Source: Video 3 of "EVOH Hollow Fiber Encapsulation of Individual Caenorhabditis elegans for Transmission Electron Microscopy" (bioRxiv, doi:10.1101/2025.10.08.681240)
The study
A methods paper. The authors describe how to handle single small nematodes, C. elegans (wild-type N2, young adults, about 1 mm long and 50 µm wide), and enclose each one in a transparent hollow fiber for electron microscopy.

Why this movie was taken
It accompanies the methods section on making and using the hand tools, here the wire loop, which is meant for moving individual worms or fixed worm pieces between liquids. The loop is platinum wire (0.008 inch, about 0.2 mm thick) twisted around a hypodermic needle, with an inner diameter of about 0.5 mm. Worm work was done under a stereo dissecting microscope lit from below, so wire, needle and worms should appear dark on a lighter field. No fluorescent marker or stain is mentioned. The movie has no caption, clock or scale bar; the frame interval is unknown, and brightness and magnification may change between shots. Whether the worms shown are alive or fixed is not stated.

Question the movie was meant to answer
How is the wire loop made and used, and how do the worm and the liquid behave when it is used?

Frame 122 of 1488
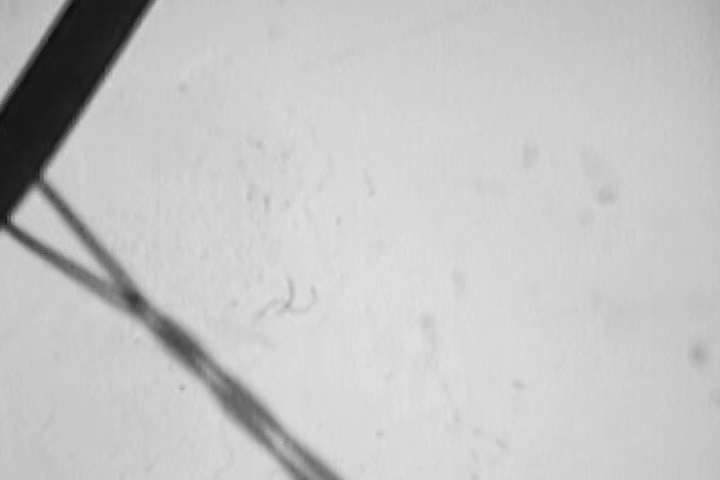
The system will be a single nematode, the thin liquid film around it, and a platinum loop that has to hold both. A young adult *C. elegans* is a fluid-filled tube about 1 mm long and 50 µm wide, with internal pressure pushing against a flexible collagen cuticle. At this size surface tension far outweighs the worm's weight, so a wetted ring about 0.5 mm across should hold a film or droplet that carries the worm without gripping it. That matters for electron microscopy, because pinching can tear the cuticle or crush tissue, and drying can collapse the body. A living worm could also bend and swim in the carried liquid, whereas a fixed one would move only with the flow. The movie should show whether capillarity lifts the worm and whether it lets go again in new liquid.

For now no worm is being handled. The loop is apparently being formed: two wire strands leave opposite sides of the dark hypodermic needle, cross, and twist into a shaft, so the needle probably sets the loop's inner diameter. No liquid film or meniscus is evident. The faint curved threads nearby show no recognisable worm anatomy and may be debris; one frame cannot tell whether they move.

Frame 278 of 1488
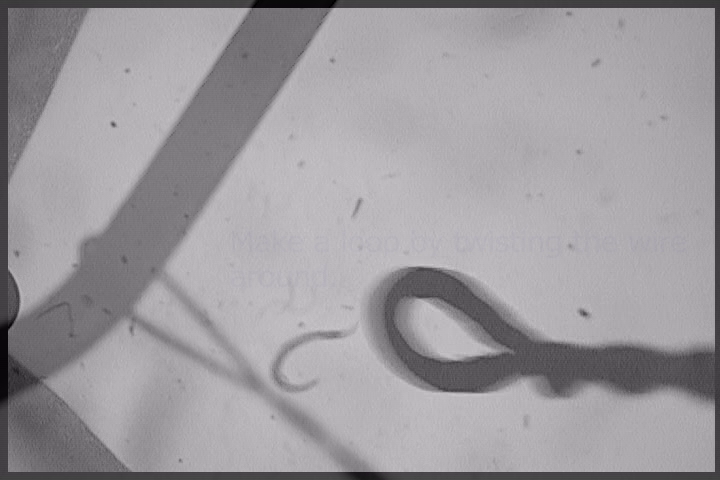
A nematode now lies just ahead of the finished loop, not yet held by it, and it is already bending. As this shot fades in, its slender body goes from a shallow S to a hook within about a dozen frames, before the wire reaches it, so its own body-wall muscles are the likelier cause; liquid stirred by the approaching loop is the alternative. A shape kept by fixation would not change like this. One end is drawn to a finer point that is probably the tail.

Taking the wire as 0.2 mm thick, the worm measures roughly 1 mm along its curve, as expected for an adult. It is longer than the loop's opening, so it would have to bend to fit fully inside or hang over the rim, and capillary liquid would need to support it along its length. No meniscus is evident in the opening, though a flat film could be invisible.

Before this, the wire, wrapped around the needle, was twisted into a tighter shaft, confirming the earlier reading. The needle and strands still visible belong to that fading shot, not to the worm's surroundings.

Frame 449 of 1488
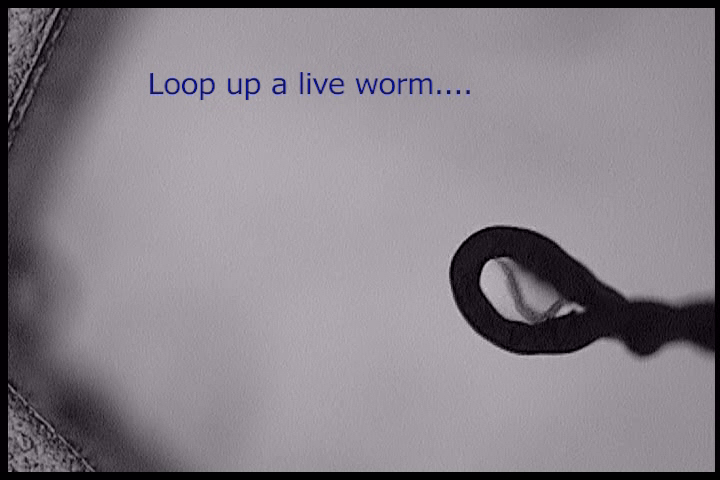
The live worm is now lifted out of the dish, and the liquid held by the loop carries it. As the loop slid over it, the worm curled from a hook into a tight ring and lay inside the opening. It then slipped partly under the rim, one end projecting beyond it, until the loop was moved back over it. Nothing gripped it in the bath.

A dark halo then travelled down the twisted shaft, surrounded the loop and disappeared. That is probably the stretched liquid surface, first around the shaft, then around the ring as the wire rose, and finally breaking. When focus was brought up to the loop, the worm lay curled inside the opening, partly against the inner edge of the wire. The rest of its body crossed open space, so something transparent must support it, almost certainly a capillary film.

The worm then opened from that ring through a U into a sharply bent V reaching the rim, while the loop barely moved. With the "live worm" caption, this supports active bending. In *C. elegans*, opposing dorsal and ventral body-wall muscles bend the pressurised body; here they probably keep working, hemmed in by a film narrower than the worm is long.

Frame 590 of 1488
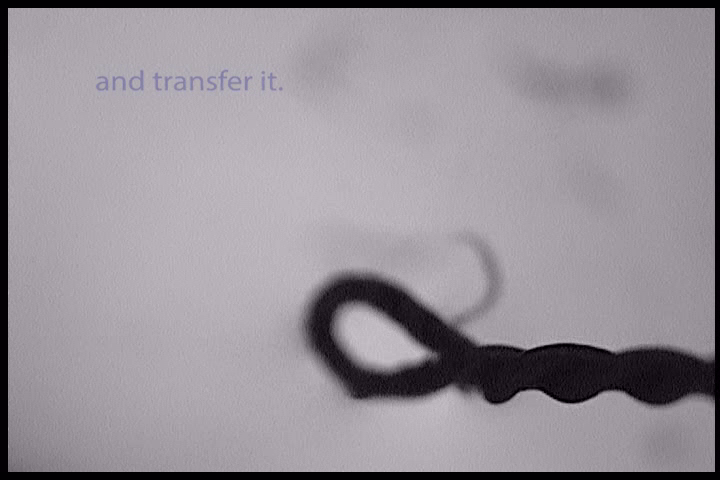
The worm has just been released into new liquid, after working its muscles throughout the ride. While the loop hung above the dish, the body went from the V to a fold along the rim, an arch, a U, a nearly straight bar across the opening and then a closed ring. The loop's drift cannot produce such reversals of curvature, so they support active dorsal and ventral bending, folded tightly because the opening is shorter than the worm. In the ring the worm looked softer than the wire around it, so it probably lay at a slightly different depth.

The loop then crossed the dish edge out of focus, but it came back into focus above the new bath with the worm still inside and bending. Release followed within about six frames. As the loop met the liquid, the sharp body in the opening gave way to a faint curve, and the worm then appeared outside, hooked beside the twisted neck, with the opening empty and bright. Probably the carried liquid merged with the bath, abolishing the air–liquid surfaces that confined the worm, so flow or its own movement took it out. Whether its near end still touches or passes beneath the wire is unclear.

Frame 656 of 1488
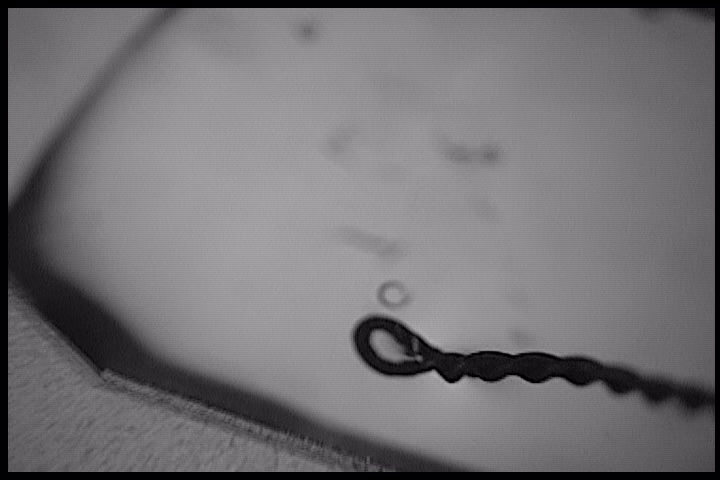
The worm is alive and mobile after transfer, and the empty loop no longer holds it. A clear gap soon opens between its near end and the wire, settling the earlier doubt about contact. Its hook straightens along most of its length, then deepens into a U; the body next takes an S shape, curls the opposite way into a C, and closes into a small ring. The S carries opposite bends at once, so drift or a simple roll is unlikely to explain the sequence. Alternating dorsal and ventral muscle contraction probably bends the body, while internal pressure and the elastic cuticle help it straighten again.

Early on, a dark halo briefly surrounds the loop as it disturbs the surface. The worm shifts toward the wire and partly back relative to the floor debris, so flow, or lensing by the tilted surface, also changes where it appears. In other work, *C. elegans* swims with C-shaped dorsal and ventral bends (PMC4277086), and coils occur during deep turns (PMC5030097); this ring could be such a coil or partly a projection effect. The worm makes little clear headway here, and its apparent shrinkage is only the view widening. Visible motility argues against gross injury, but cannot exclude subtle damage.

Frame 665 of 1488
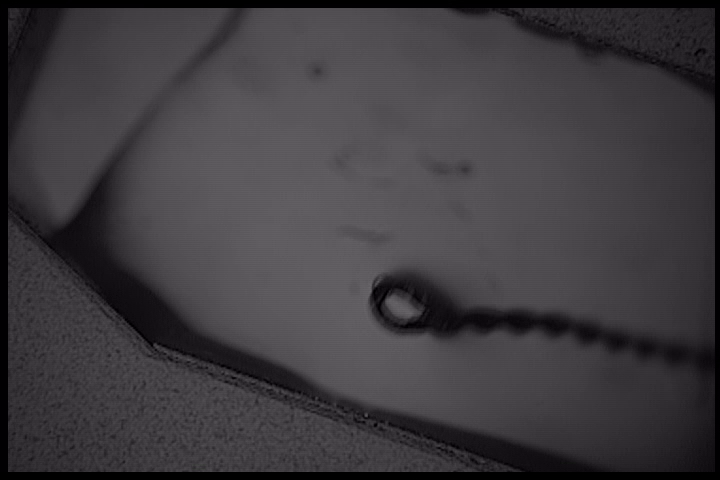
The worm stays coiled, and then the loop comes over it, probably to pick it up again. Its ring persists beside the rim at first, with a short free end now projecting from it. That overlap fits a truly coiled body better than a chance viewing angle, probably with one side's body-wall muscles held contracted, although so few frames cannot show how firmly the posture is kept. The ring is about 0.4 mm across, taking the wire as 0.2 mm thick, so its circumference roughly matches one adult body length.

A dark halo first appears on the twisted neck and the opening brightens, so the loop is probably already in the liquid. The loop then moves onto the worm, and the halo spreads around the wire much as at the first capture. Probably the moving wire pulls up a meniscus, whose slopes bend light away. Most of the ring is now hidden, but a thin arc still shows just beyond the loop's far rim, so the worm lies partly under the wire rather than centred in the opening. Coiling makes it compact enough to fit, yet this is not a secure hold. The general darkening is a shot fade, not a change in the liquid.

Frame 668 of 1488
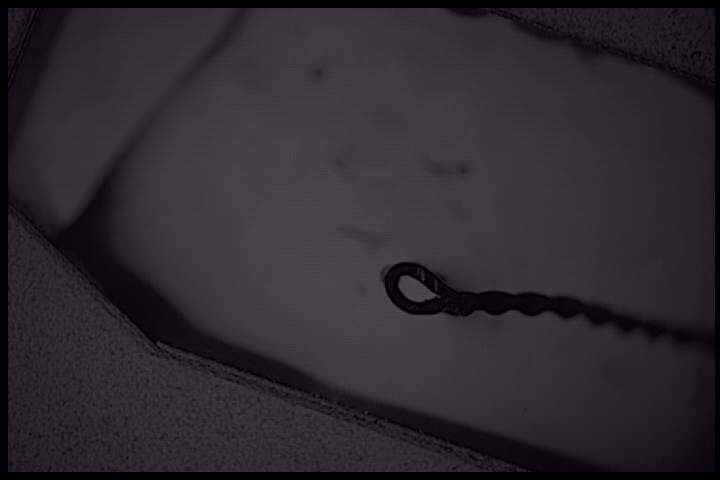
The meniscus around the loop has collapsed, and the worm is not in the opening. The dark halo around the wire and neck vanishes almost at once, the wire comes into sharp focus, and the dish-floor debris stays blurred. This fits a stretched liquid surface that let go, since surface tension acts quickly at this scale. Whether the loop is now clear of the bath or just at its surface cannot be told: the opening is evenly bright, with none of the grey shading seen when the loop held a curved film before this attempt.

No worm body crosses the opening. Beyond the loop's tip, a thin curved band shows past the rim, with the same tone and thickness as the coiled worm seen a few frames earlier, so it is probably that coil with the rest hidden by the wire. Compared with the floor debris, the coil has shifted along with the loop by roughly 0.3 mm, so wire or flow has dragged it. Being dragged is not the same as being captured, and active movement cannot be judged here.

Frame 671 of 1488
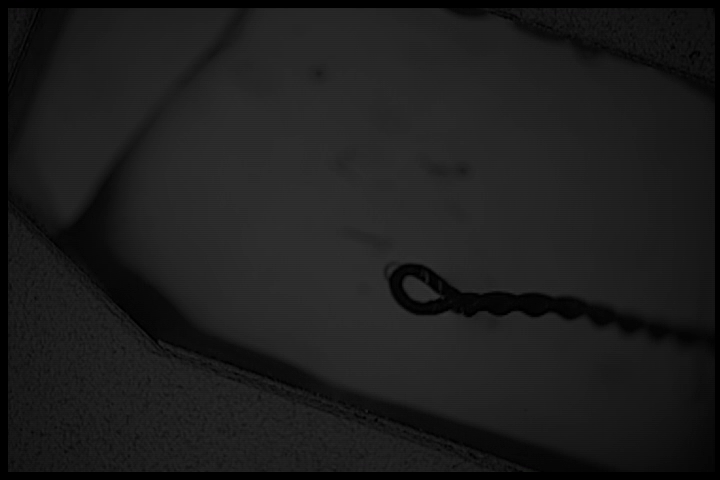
The coiled worm is probably emerging from beneath the wire rather than being held by it. More of the thin curved band now shows past the loop's tip, arcing out from the rim and back to it with clear background inside. Its tone, thickness and curvature match the ring the worm made just before, and it is about as thick as an adult body, so a clinging droplet is a weaker explanation.

The loop and the floor debris shift together over these few frames, so their common movement does not show that the worm is being carried. Against both, the arc moves slightly outward from the rim. Liquid flowing away from the wire, the loop being lifted or tilted, or a small muscular movement could each do this, and so brief a view cannot separate them. The worm may still be attached to the outside of the rim by a thin capillary layer, but the opening holds no body, so the second capture is doubtful. The deepening darkness is only the shot fading.

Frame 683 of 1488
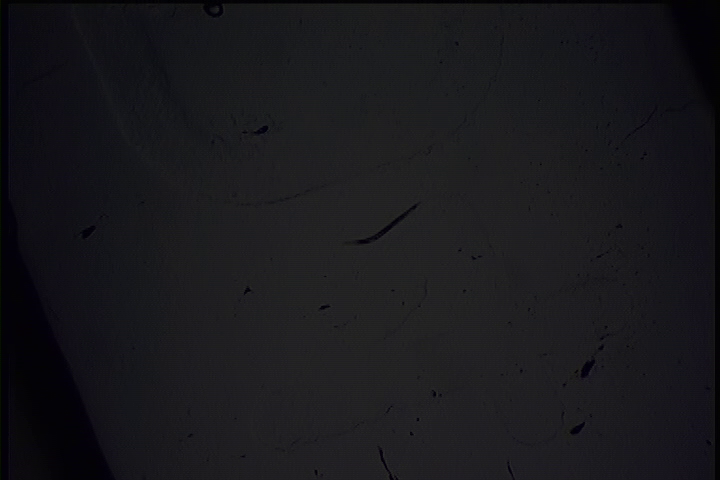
A different shot has begun, and the nematode in it lies open and nearly straight in a gentle curve, with no loop near it. Its outline, position and curvature stay the same as the picture fades in, whereas the earlier live worm kept folding and coiling. Either its opposing dorsal and ventral muscles are briefly balanced, or the worm is fixed, with crosslinked proteins holding its shape. So short a view cannot separate these, and nothing shows it is the same individual.

Most of the body is dark and one end fades to a pale, fine taper. In transmitted light, the granule-rich intestine and the gonad make a *C. elegans* midbody dense, so the pale end is probably the head, where the clear pharynx lies; in the authors' companion dissection movie, a similar pale end is cut as the head. A tail tip cannot be excluded.

Just before the cut, the coiled live worm slid further out from the loop until about three-quarters of its ring showed beyond the rim. It was therefore not fixed to the wire, and the second capture probably failed or left the worm only loosely attached outside the loop.

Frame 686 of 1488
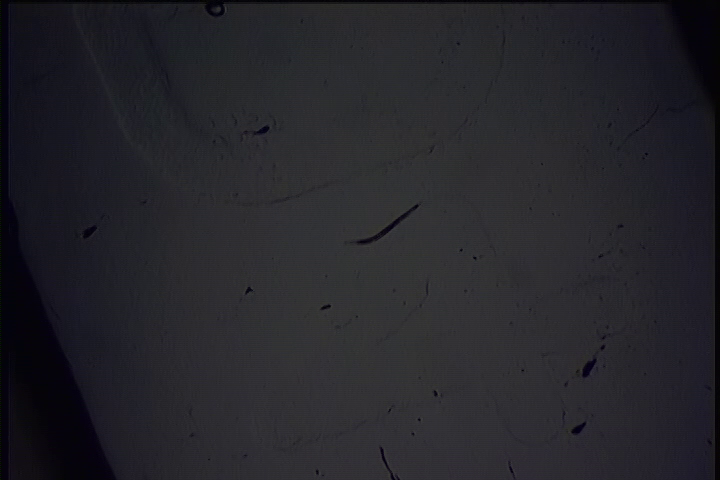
The worm has not visibly changed. Its gentle curve, pale tapered end and position relative to the surrounding debris all hold as the picture brightens, so neither its muscles nor any flow measurably moved it. That fits a fixed body, but three frames are too few to exclude a live worm pausing between bends, since even an active swimmer could look still for so short a time. The debris is equally still, but it may simply be stuck to the surface, so it says little about the liquid.

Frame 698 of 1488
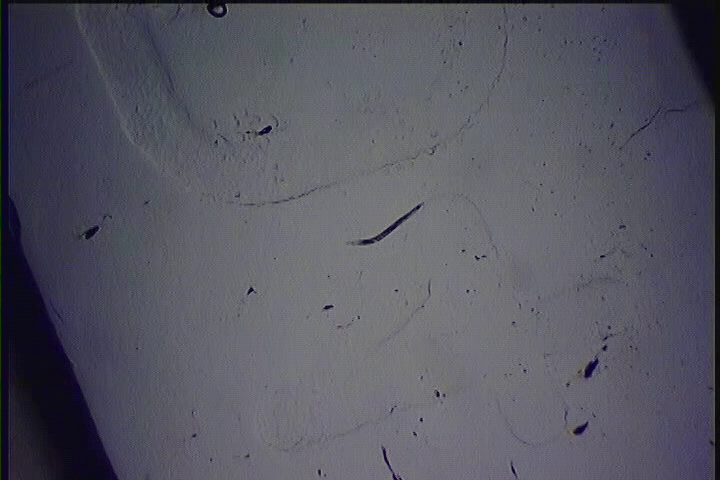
The worm still shows no active movement. It keeps the same shallow curve and pale taper, and its slight shift is shared by the debris, so the whole view moved rather than the animal. A fixed body remains the simpler reading, because the live worm earlier refolded repeatedly, but this stretch is too short to rule out a pause.

As the shot brightens, the surroundings become clearer: a broad textured band with a curved margin, and faint winding lines, one of which begins near the worm's darker end. On agar, a crawling *C. elegans* can leave grooves, but dried residue, scratches or marks on the dish floor would look similar, and no worm is seen making these marks. No meniscus shows yet whether this worm is immersed.

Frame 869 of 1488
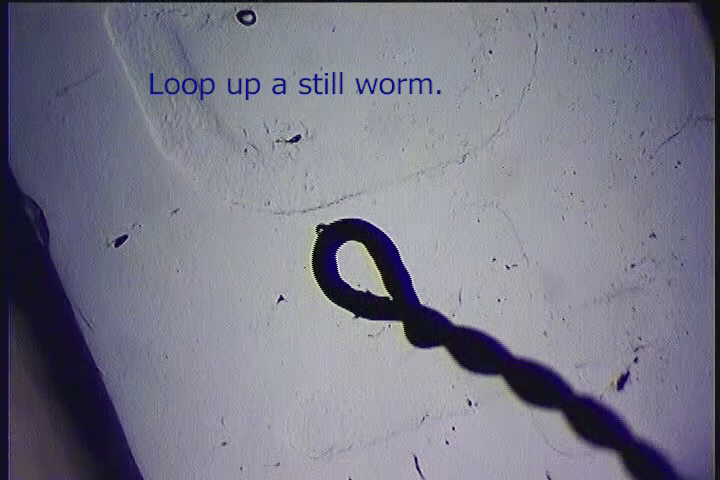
The still worm is pushed and rolled about by the loop, and its own muscles show no part in it. It keeps the same shallow curve for many frames before the loop arrives. As the wire enters, a dark halo spreads around the ring and the images of the worm and nearby debris swing aside, then return. That is the dented liquid surface acting as a lens, so the worm is immersed.

The loop then nudges the worm repeatedly. Each time it rests at a new place or angle, and at one point its shallow curve appears mirrored, as a stiff curved rod looks when rolled over. It shows no refolding like that of the live worm. This fits the "still worm" caption and an inert body, though the caption does not say whether it is fixed; in the authors' companion movies, worms handled this way are labelled as fixed and hold similar shapes.

Late in the interval the worm passes through the opening and then shows only as a short, dark, sometimes hooked piece beside the rim. It has probably tipped up, so that we see it nearly end-on; it was not cut. Now a small bump on the rim is probably one of its ends, and no pickup has yet succeeded.

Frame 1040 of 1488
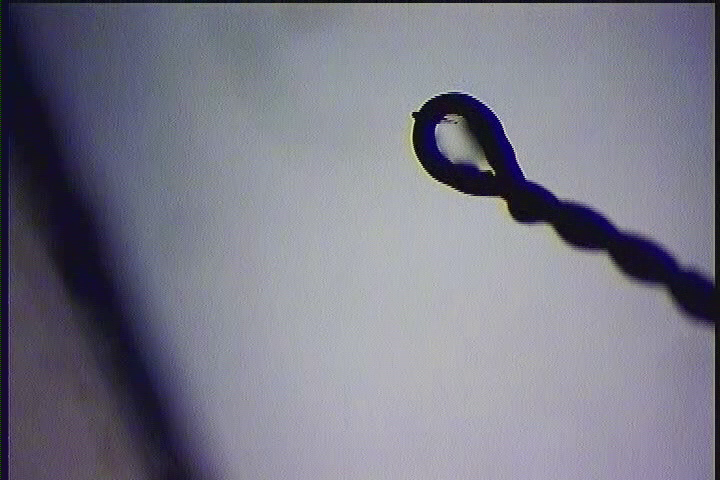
The still worm is picked up passively: the wire lifts it off the floor, flow turns it, and the liquid surface finally draws it against the loop. It first reappears at nearly full length beyond the rim, blurred while loop and floor are sharp, so it has been swept up to another depth. The loop is brought under it, and once focus follows, the worm lies across the opening with one end past the rim. It then pivots through a wide angle until an end juts from the far side. It turns mainly as a rod, unlike the live worm, which fits drag on an inert, perhaps fixed, body.

A dark halo moves down the twisted shaft to the neck, surrounds the loop and collapses within about three frames, tracing the meniscus as wire leaves liquid and the bridge snaps. As that surface arrives, the projecting end curves the opposite way and then shortens to a stub. It may have rolled over, or capillary force may have bent and pulled it in, so perfect rigidity is not shown. Afterward the stub outside the rim and a short streak inside remain, suggesting the worm lies across the wire, largely hidden. Shading in the opening suggests a curved liquid film.

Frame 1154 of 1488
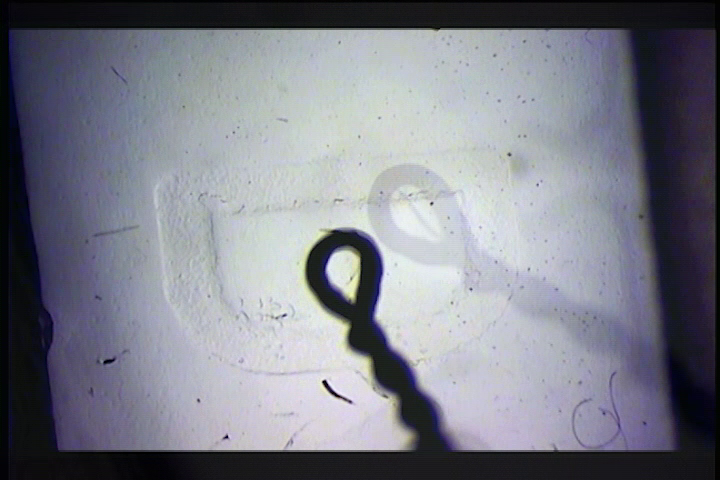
The inert worm shifts from lying across the wire to lying lengthwise in the loop, held by the liquid there. For a long while only a stub outside the rim and a short streak inside are visible. Then, within about ten frames, the stub disappears and the streak swings and lengthens into a narrow, nearly straight band running toward the neck, which fits a body sliding inward with its ends hidden by the wire. It shows no folding, so capillary pull or tilting of the loop explains the turn better than muscle. The broad shading fades over the same period and beyond, perhaps because a bulging droplet flattened and brought the worm into a thinner film. The abrupt exchange of stub for band makes a mere crease in the film less likely.

The scene then changes before any release is seen. The loop now lies over a faintly outlined rectangle with a broad textured band, resembling the floor marking in the previous shot. A short, dark, curved body beside the shaft and a thinner rod at the loop tip stay put while the loop shifts. At roughly 0.3–0.4 mm, both are too short for whole adults, so they could be fixed worm pieces or debris. The pale second loop belongs to the fading shot.

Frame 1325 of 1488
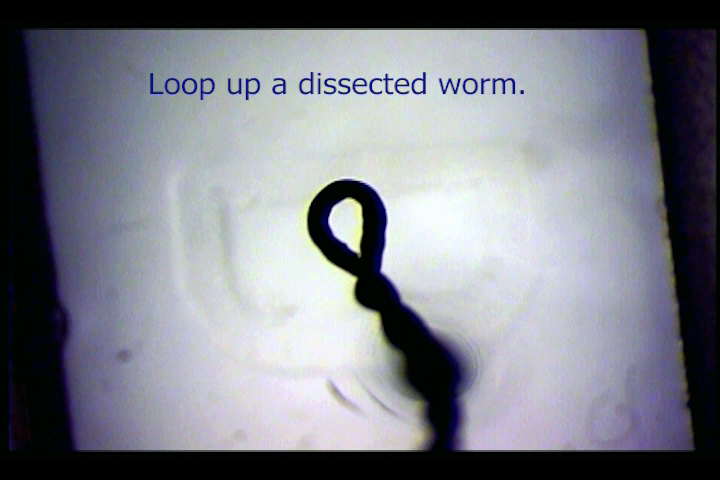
The dissected worm piece is moved passively by the loop and has probably been picked up, although it is now hidden. The caption identifies the target as a dissected worm, supporting the earlier reading of the thin rod as a cut piece: roughly 0.3–0.35 mm long, about a third of an adult. Pickup takes several tries. The wire nudges the piece, passes over it and uncovers it again, turning it from across the loop's tip to a steep angle and partly back, always nearly straight. Only at the last advance does it stay hidden when the loop stops. Push or drag from the wire explains this without muscle. The curved body beside the shaft stays in place and remains unidentified.

A dark halo then travels up the shaft toward the neck as the dish floor blurs, so the rising wire is crossing a liquid surface; the outlined area is therefore immersed. The halo has not reached the loop, so capillarity has yet to test the hold. Cutting opens the cuticle, which should help fixative and resin enter; a fixed piece should keep its shape despite losing internal pressure.

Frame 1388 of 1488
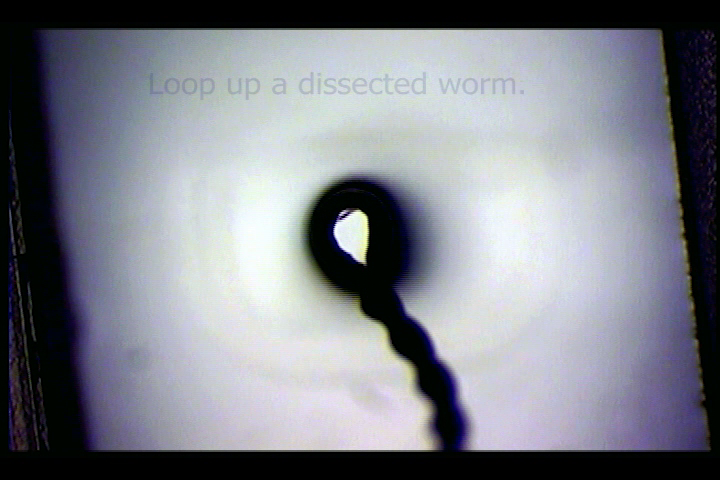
The dissected piece now probably reappears inside the loop, riding passively as the wire leaves the liquid. A thin oblique streak shows across the far end of the opening soon after the rise begins, then keeps its place against the rim while the loop shifts and the dish floor blurs. About 0.2 mm of it is visible, less than the piece's earlier length, so the rest is probably under the wire. It emerged before the surface reached the loop, so drag or tilting more likely exposed it than capillarity. A fold of liquid is less likely for the same reason, though no anatomy is resolved.

The halo pauses near the neck, then quickly engulfs the whole loop, as the meniscus moves from the shaft to the broader ring. The streak does not turn or bend as this happens, so the piece is resting against the rim, though it may still be free to pivot. The halo persists, so liquid still links loop to bath and the hold remains untested by pinch-off. The unidentified curved body stays behind on the floor.

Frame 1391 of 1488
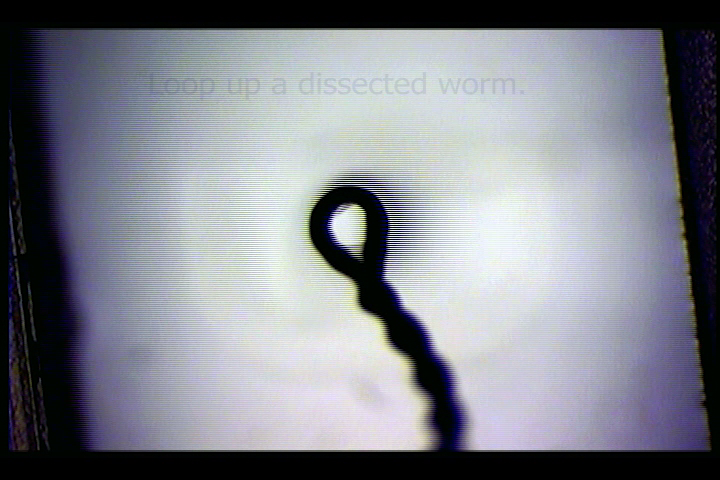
The liquid bridge between loop and bath has just snapped, putting the dissected piece through the pinch-off test that was still pending. The broad dark halo that engulfed the loop collapses within about one frame: the interlaced image still carries it in the lines recorded before the break and has none in the lines recorded after. The rupture was therefore very fast, as expected when surface tension drives a thinning neck of liquid at this scale.

The liquid left in the loop changes shape at the same instant. Before the break the opening was evenly bright; just after it, one side is about a tenth darker than the other. That fits a curved film now spanning the ring, free of the bath below, although the loop also jumps out of focus.

The fate of the piece is not yet clear. The faint trace of its streak at the far rim belongs to the earlier moment, and the blurred loop after the break does not resolve it. Nothing is seen falling away or crossing the opening.

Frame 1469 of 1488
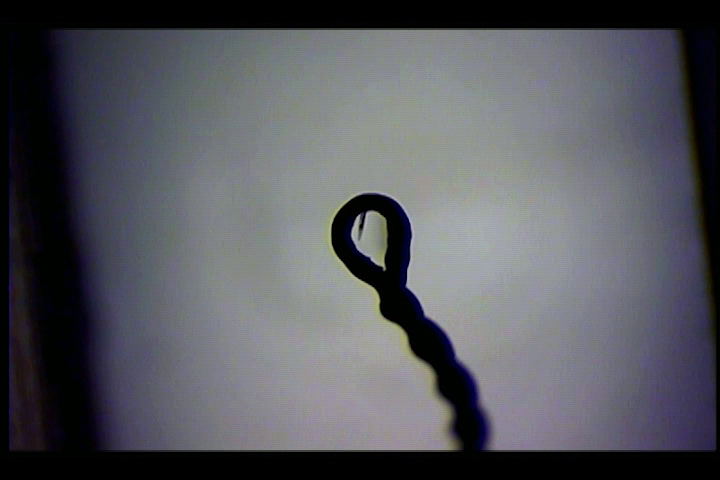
The dissected piece has passed the pinch-off test: it stays with the loop, now hanging from the far rim into the opening. Once the loop came back into focus after the liquid bridge broke, the piece was a short oblique streak against the rim. It then swung inward quickly and lengthened, turned only slightly more, and kept that pose as the loop drifted over the blurred dish floor. About 0.3 mm now shows, roughly 50–60 µm wide, as expected for most of the cut piece, with the rest probably under the wire.

The free end tapers, which could be anatomy or a tilt in depth. Soft shading along one side of the opening, absent before the break and still there in sharp focus, supports a curved liquid film. The swing was probably that liquid settling and dragging the straight, inert body with it, so the piece could still pivot against the metal. The final darkening is a fade, and no release is shown.

